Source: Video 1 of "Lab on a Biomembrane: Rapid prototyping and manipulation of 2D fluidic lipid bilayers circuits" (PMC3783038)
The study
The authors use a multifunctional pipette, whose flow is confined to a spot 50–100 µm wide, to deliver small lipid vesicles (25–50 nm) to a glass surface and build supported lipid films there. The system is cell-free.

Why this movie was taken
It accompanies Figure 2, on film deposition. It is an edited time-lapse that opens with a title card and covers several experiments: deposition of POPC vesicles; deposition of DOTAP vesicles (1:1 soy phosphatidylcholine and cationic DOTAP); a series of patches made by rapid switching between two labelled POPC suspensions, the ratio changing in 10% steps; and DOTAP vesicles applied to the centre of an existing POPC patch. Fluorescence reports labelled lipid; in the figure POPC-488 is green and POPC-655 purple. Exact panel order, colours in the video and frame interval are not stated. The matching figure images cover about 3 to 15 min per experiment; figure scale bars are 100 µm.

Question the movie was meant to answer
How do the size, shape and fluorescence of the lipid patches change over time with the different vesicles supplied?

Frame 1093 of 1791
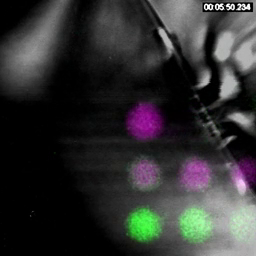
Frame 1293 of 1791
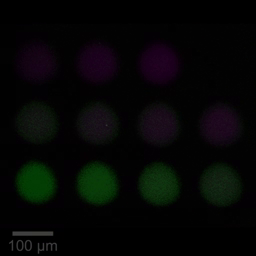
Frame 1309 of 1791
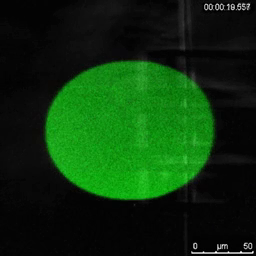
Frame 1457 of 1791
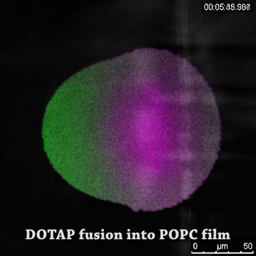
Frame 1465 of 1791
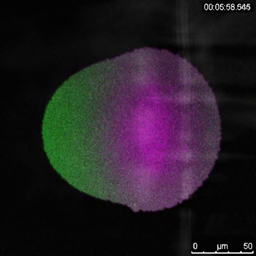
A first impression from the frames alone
DOTAP replaces more POPC area than the patch gains. By about 1:50 the DOTAP lens is roughly 28 by 80 µm, on the order of a tenth of the starting patch, and it has lost most of its POPC-488 signal. The outline has grown only from about 138 by 114 to 141 by 117 µm, about 5% in area. A bilayer can be compressed by only a few percent, so displacement of POPC in the plane may not account for the missing signal. Possible explanations are quenching or energy transfer by the second dye, lipid exchange with passing vesicles, POPC leaving into the flow, DOTAP vesicles stacked on top of the membrane, or DOTAP lipid that has not added bilayer area. The POPC-488 signal also begins to fall at about 0:32, before DOTAP label is clear at 0:39.

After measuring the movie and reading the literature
Green dye dims beyond added membrane area
In one filmed membrane patch, feeding in positively charged vesicles darkens the green label over an area about five times larger than the patch gains; the authors already report this kind of mismatch for this experiment and attribute it mainly to energy transfer between the two dyes, with film compression as an alternative.

What would decide the cause cannot be run here: raw channels, unlabelled DOTAP vesicles, acceptor bleaching or lifetime. What follows is one patch (1 of 1 in the movies) in display video.

Seen: a POPC patch carrying a green dye receives cationic DOTAP vesicles carrying a far-red dye. By 1:50 the outline has grown 5.6%, yet green is more than half lost over 25% of the starting patch, and the depth-weighted loss is 27%: about five times the area gained. Threshold and saturation do not explain it. One detail fails: green does not fall first. Both labels change in the same frame, at 0:32.

Does the dark area measure lipid that has left? Pure sideways displacement would keep total green constant. Green does rise on the left at first, but total green falls to 0.83 by 1:50 and 0.53 by 3:41. Displacement alone is insufficient.

Inferred: energy transfer to the far-red dye causes most of the excess loss. In Video 2, where two POPC films mix after writing has ended, green falls 41% with area constant within 1%; the supplement shows the same in two of two lane pairs. Where films do not mix, green drops only about 10% in ten minutes, so bleaching is too small. At the end green is about a quarter of its start everywhere, far below dilution by a 20% larger area.

Several measurements go against a clean reading. Green at a given magenta level drifts over time, and the anticorrelation disappears once the dyes are mixed; simple replacement would also produce it early on. On the left, green falls while displayed magenta is barely above zero, so a gain change is possible. Red in Video 2 has an abrupt step, so it is not used. Video 3 was inconclusive. The near-total darkness of the lens core is affected by the changing transmitted-light overlay. The split between displacement and quenching is untested.

The source paper already contains the finding. Fig. S6 plots area, green and red for this experiment, states that about 15% area growth goes with about 60% green loss, attributes it to energy transfer, and offers compression with more DOTAP than the area predicts as alternative. The main text's claim that POPC was displaced 'entirely' is stronger than that caption allows. Only the explicit early ratio is unprinted. I score it low.

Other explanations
A. In-plane displacement alone: 7%. For: green rises outside the lens and the outline grows. Against: summed green falls 17% by 1:50 and 47% by 3:41; conserved lipid should keep it.
B. Under-packed or compressed POPC film, so more DOTAP enters than the outline shows: 30% as a contributor, 7% as main cause. For: early rise on the left where no red is detectable; the authors name it. A uniform true 16% rise would make room for a hole of about 19% (inference). Against: rise is uneven (about 1.18 near the left rim, 1.08 at upper and lower left at 1:50, 0.93 on the right), edge movement exaggerates it, gain drift uncontrolled, and it cannot lower summed green.
C. POPC lost to flow or exchanged with passing vesicles: 8%. Untested here. Against: Video 2 green falls after writing has ended; the authors call lipid loss negligible.
D. DOTAP vesicles stacked on top: 3%. In the reversed order, adhered vesicles look speckled, while the lens is smooth and its red spreads. No direct test.
E. Bleaching, gain or display change as main cause: 7%. Bleaching of about 10% per 10 min (Fig. 3f) is too small for 47% in 3.7 min, and summed green then levels off (0.49 at 1471, 0.46 at 1681). A gain change in the left fall is not excluded. The POPC-alone segment is no bleaching control, because vesicles were still supplied. In Video 3 green falls in one run (183665 to 110328, frames 185-285) and is roughly level in the other (143267 to 135238, frames 745-885), with labelled antibody present in both, so it does not decide.

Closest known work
PMC3783038 (source, opened with supplement): nearest; same patch, same mismatch, same two explanations. Left as new: only the explicit ~5:1 ratio at 1:50, from display video.
PMC11427787 (passages opened): dye quenching in supported bilayers, significant at 1% probe, warns against reading intensity as amount. Same caution; single dyes, no vesicle fusion.
PMC9097520 (passages opened): supported patches from giant vesicles; no two-dye area budget.
PMC9986866 (abstract opening only): lipid-dye self-quenching measured by lifetime; not opened.

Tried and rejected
Green loss before DOTAP label: rejected.
Core green recovery after the transmission shift as proof of displacement: rejected, R and G rise together by about 14 levels.
Single universal green-versus-red curve: withdrawn; the relation drifts and vanishes once mixed.
Video 2 red rise as evidence of transfer: withdrawn, abrupt step in red.
POPC-alone segment as a bleaching control: withdrawn, supply was on.
Video 3 as a bleaching control: inconclusive.
Video 4 as a negative control: weak.
Saturation: none in green.
Seven searches found no other two-dye area budget for localised fusion; the index is limited to open papers.

